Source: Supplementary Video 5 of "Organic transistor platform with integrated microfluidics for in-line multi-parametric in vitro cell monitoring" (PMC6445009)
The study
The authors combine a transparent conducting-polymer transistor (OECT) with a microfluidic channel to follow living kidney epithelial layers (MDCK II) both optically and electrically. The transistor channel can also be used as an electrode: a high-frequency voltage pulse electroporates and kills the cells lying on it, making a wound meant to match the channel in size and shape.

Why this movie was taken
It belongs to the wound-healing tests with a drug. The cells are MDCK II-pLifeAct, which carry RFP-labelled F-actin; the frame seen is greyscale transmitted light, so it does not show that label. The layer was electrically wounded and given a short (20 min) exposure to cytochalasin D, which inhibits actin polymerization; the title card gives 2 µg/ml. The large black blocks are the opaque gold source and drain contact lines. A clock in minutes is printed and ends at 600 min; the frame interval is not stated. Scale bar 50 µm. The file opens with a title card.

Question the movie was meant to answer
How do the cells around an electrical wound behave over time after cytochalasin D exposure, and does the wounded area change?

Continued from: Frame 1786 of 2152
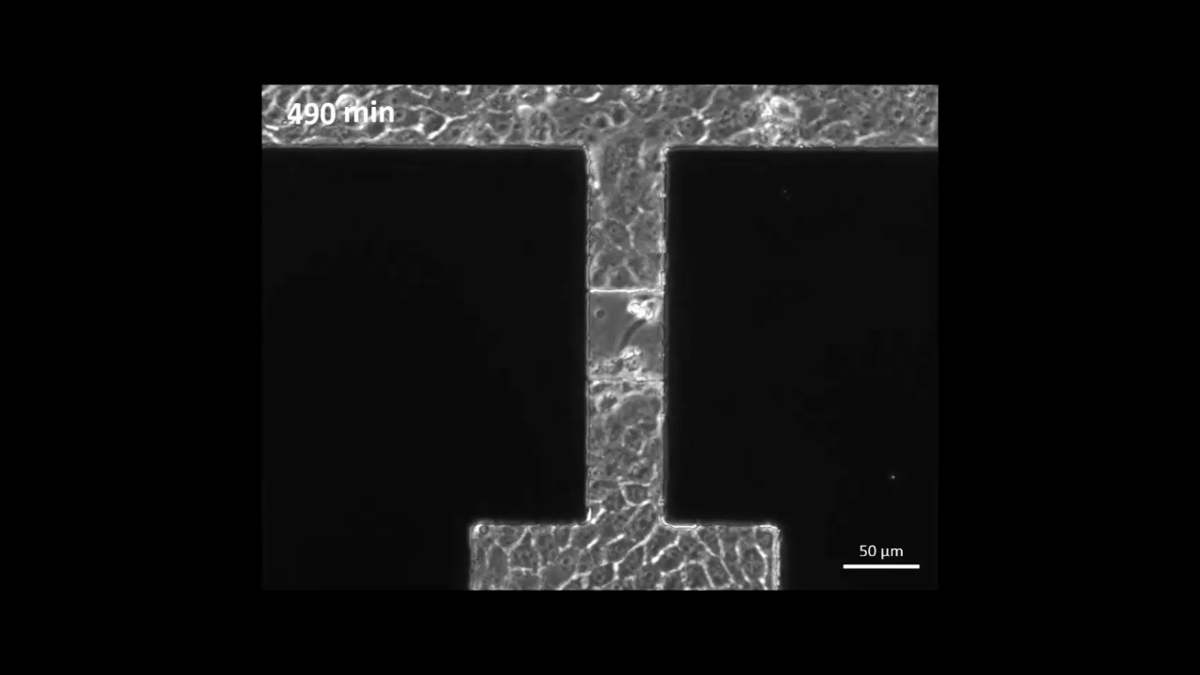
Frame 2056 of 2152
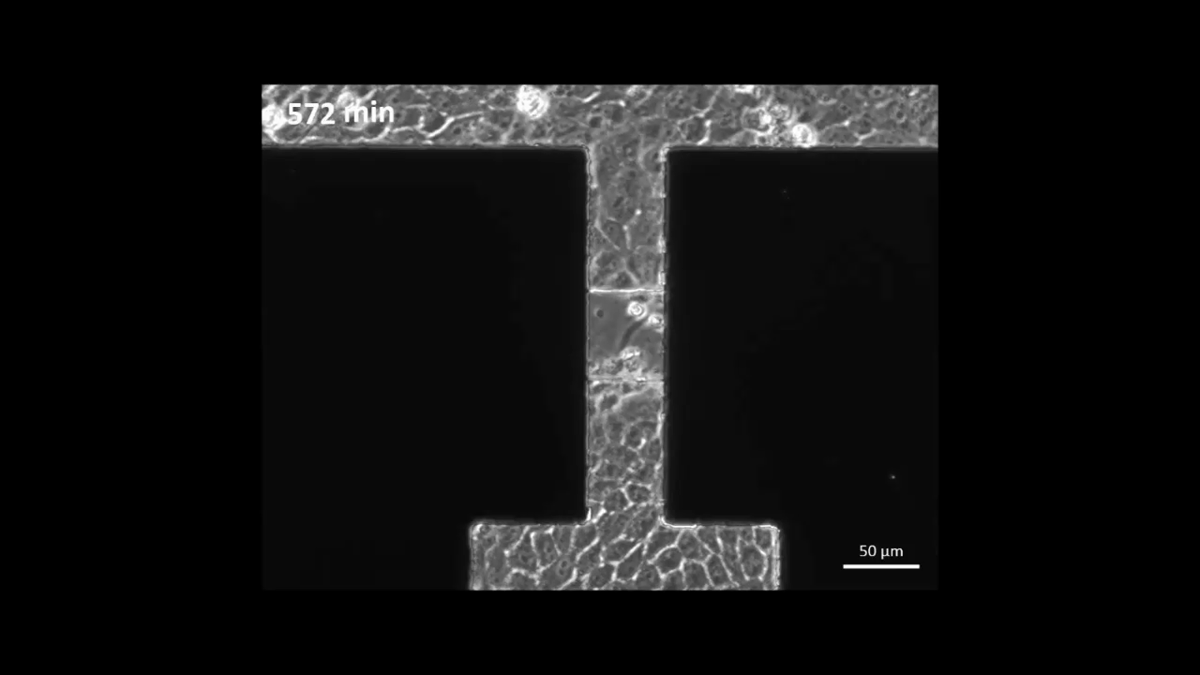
The wound remains stalled from 490 to 572 min: no cell edge crosses the straight border and the front of the remains moves less than 1 µm, although undrugged MDCK borders would typically gain about 14 to 41 µm. Border cells still adjust their joined contacts, and cells deeper behind the debris-covered border gain clearer polygonal outlines, so the layer stays cohesive and mechanically active without invading the polymer.

Cell loss in the intact sheet spreads to more places. The patch that began to brighten at about 481 min contracts into a compact, refractile body by about 525 to 530 min and then persists. Another bright body builds from a rimmed outline near the far end of the sheet, beside the printed clock, between about 507 and 525 min. At the old site, the bulging mass becomes granular by 518 min, and another rounded body persists beside it from 531 min. Their duration without visible daughter pairs favours dying or extruding cells over mitosis, perhaps from lingering drug damage or culture stress; no holes open.

On the polymer, the cluster resolves into the original rounded body and a second one that stays without spreading, so it did attach or lodge.

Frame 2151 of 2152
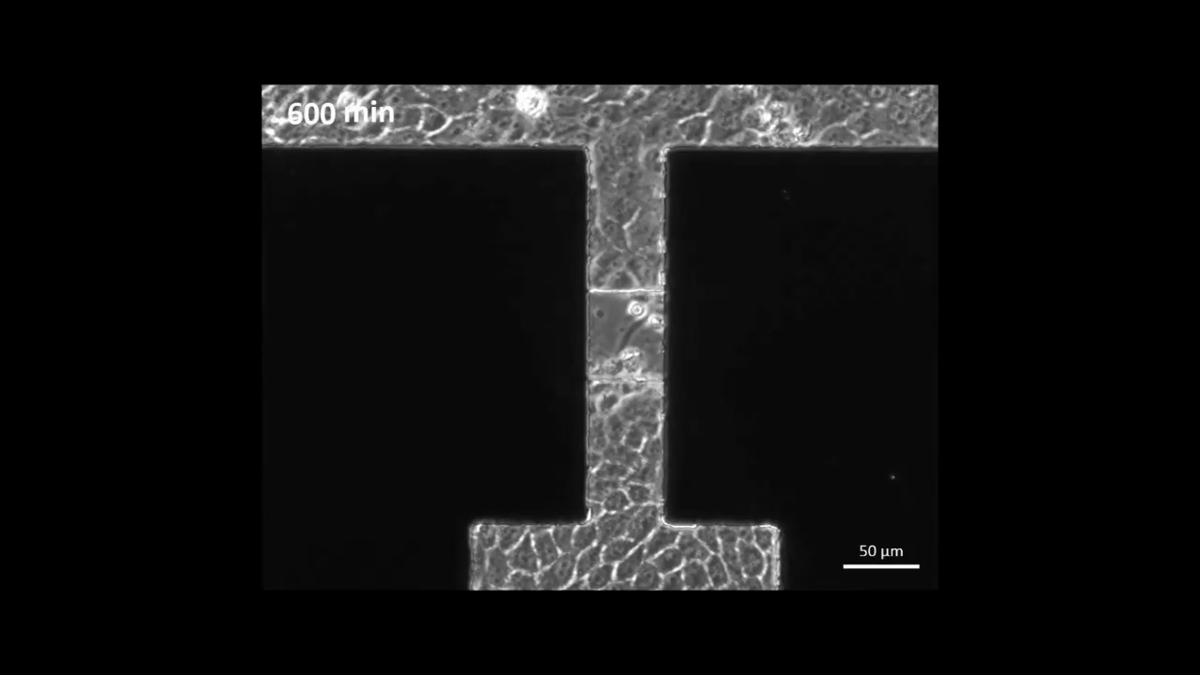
The wound ends the recording at 600 min open and close to its starting size, because the debris-covered side has given back the roughly 6 µm its front gained in the first 75 min. No cell edge has crossed the straight border as a sheet; only the small dark body beside the gold lies beyond it. The border cells still shift and bend their oblique contacts from 572 to 600 min, so junctional remodelling outlasts any productive migration.

Beside the old extrusion site, the rounded body stays compact to about 591 min, dims by 596 min and is granular by 600 min. That favours a dead cell breaking up over a cell dividing, and no hole opens. The bright body near the clock has also broken into smaller pieces, while the other refractile body persists, as do both unspread bodies on the polymer.

In the authors' undrugged companion wound on the same kind of device, cells crossed a gap about twice as long in roughly 195 min, about 16 µm per hour from each side, over a pulsed channel with similar remains. The result therefore fits failed protrusion or traction after cytochalasin D better than a barrier at the polymer. Ten hours is long for a usually reversible drug, so lasting damage to the neighbours, or differences between devices, may contribute; the F-actin signal would help separate these.

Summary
MDCK II cells form a sheet held together by junctions tied to cortical actin. Killing the cells on the polymer channel leaves a gap that border cells would normally cross by actin-driven crawling; cytochalasin D blocks the filament growth this needs.

At 1 min most of the channel is bare, with refractile remains on one side and an empty-looking patch about 12 µm deep just beyond the channel there. Cells on that side make a brief advance: they fill the patch by about 110 min and the front of the remains moves about 6 µm over the polymer by 75 min. The front holds to about 200 min, then slips back at roughly 1 µm per hour to where it began. At the straight border a small body bulges about 8 µm over the edge by 55 min and goes no further; cells behind it creep about 5 µm toward the wound by about 290 min and one becomes wedge-shaped against the edge from about 226 min, but no sheet crosses.

A rounded body settles on the polymer at about 92 min and never spreads; a second stays beside it late. In the intact sheet, refractile cells or remains accumulate at one site from about 162 min and at two further sites from about 481 and 507 min. No holes are visible.

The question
The movie answers the question for this wound. The wounded area hardly changes over ten hours, but it does not simply stand still: the debris-covered side advances slightly, stalls and withdraws (frames 151, 366, 646, 1141, 1781 and 2151), while the straight border stays at the channel edge. Neighbouring cells keep their contacts and remodel in place.

The authors' undrugged wounds (Supplementary Videos 2 and 3), on pulsed channels with similar remains, close gaps roughly twice as long in about 195 and 150 min. That makes cytochalasin D the likely cause of the failure, and the polymer edge or debris a poor explanation by itself. It is still one wound against separate devices, the actin label is not displayed here, and the gold hides the flanking cells, so lasting pulse damage and device differences remain possible.

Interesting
1. Cells on the debris-covered side could cover ground beyond the polymer, at a slow crawling pace, yet stopped at about the channel edge and later withdrew. Protrusion may recover enough for easy ground but not for the pulsed polymer, or sheet tension may win once traction fades. I am confident of the advance and withdrawal, unsure of the cause. Imaging LifeAct and focal adhesions, with drugged scratch wounds on unpulsed polymer, would separate these.

2. One site away from the wound repeatedly brightens, fragments and brightens again (162–600 min), and others join late. Successive cells may be dying and being extruded, or remains may simply collect there. I am moderately confident that cells die, less so that death spreads. Caspase and membrane-integrity reporters with a junction marker would test this, against undrugged layers.

3. Remains stay on the polymer for ten hours, changing texture, notably after 256 min, and moving forward and back with the neighbouring cells. They might conceal surviving cells joined to the sheet, or be dead material dragged by it; I am unsure which. Viability and nuclear staining, followed by gentle washing of half the wounds, would distinguish these.

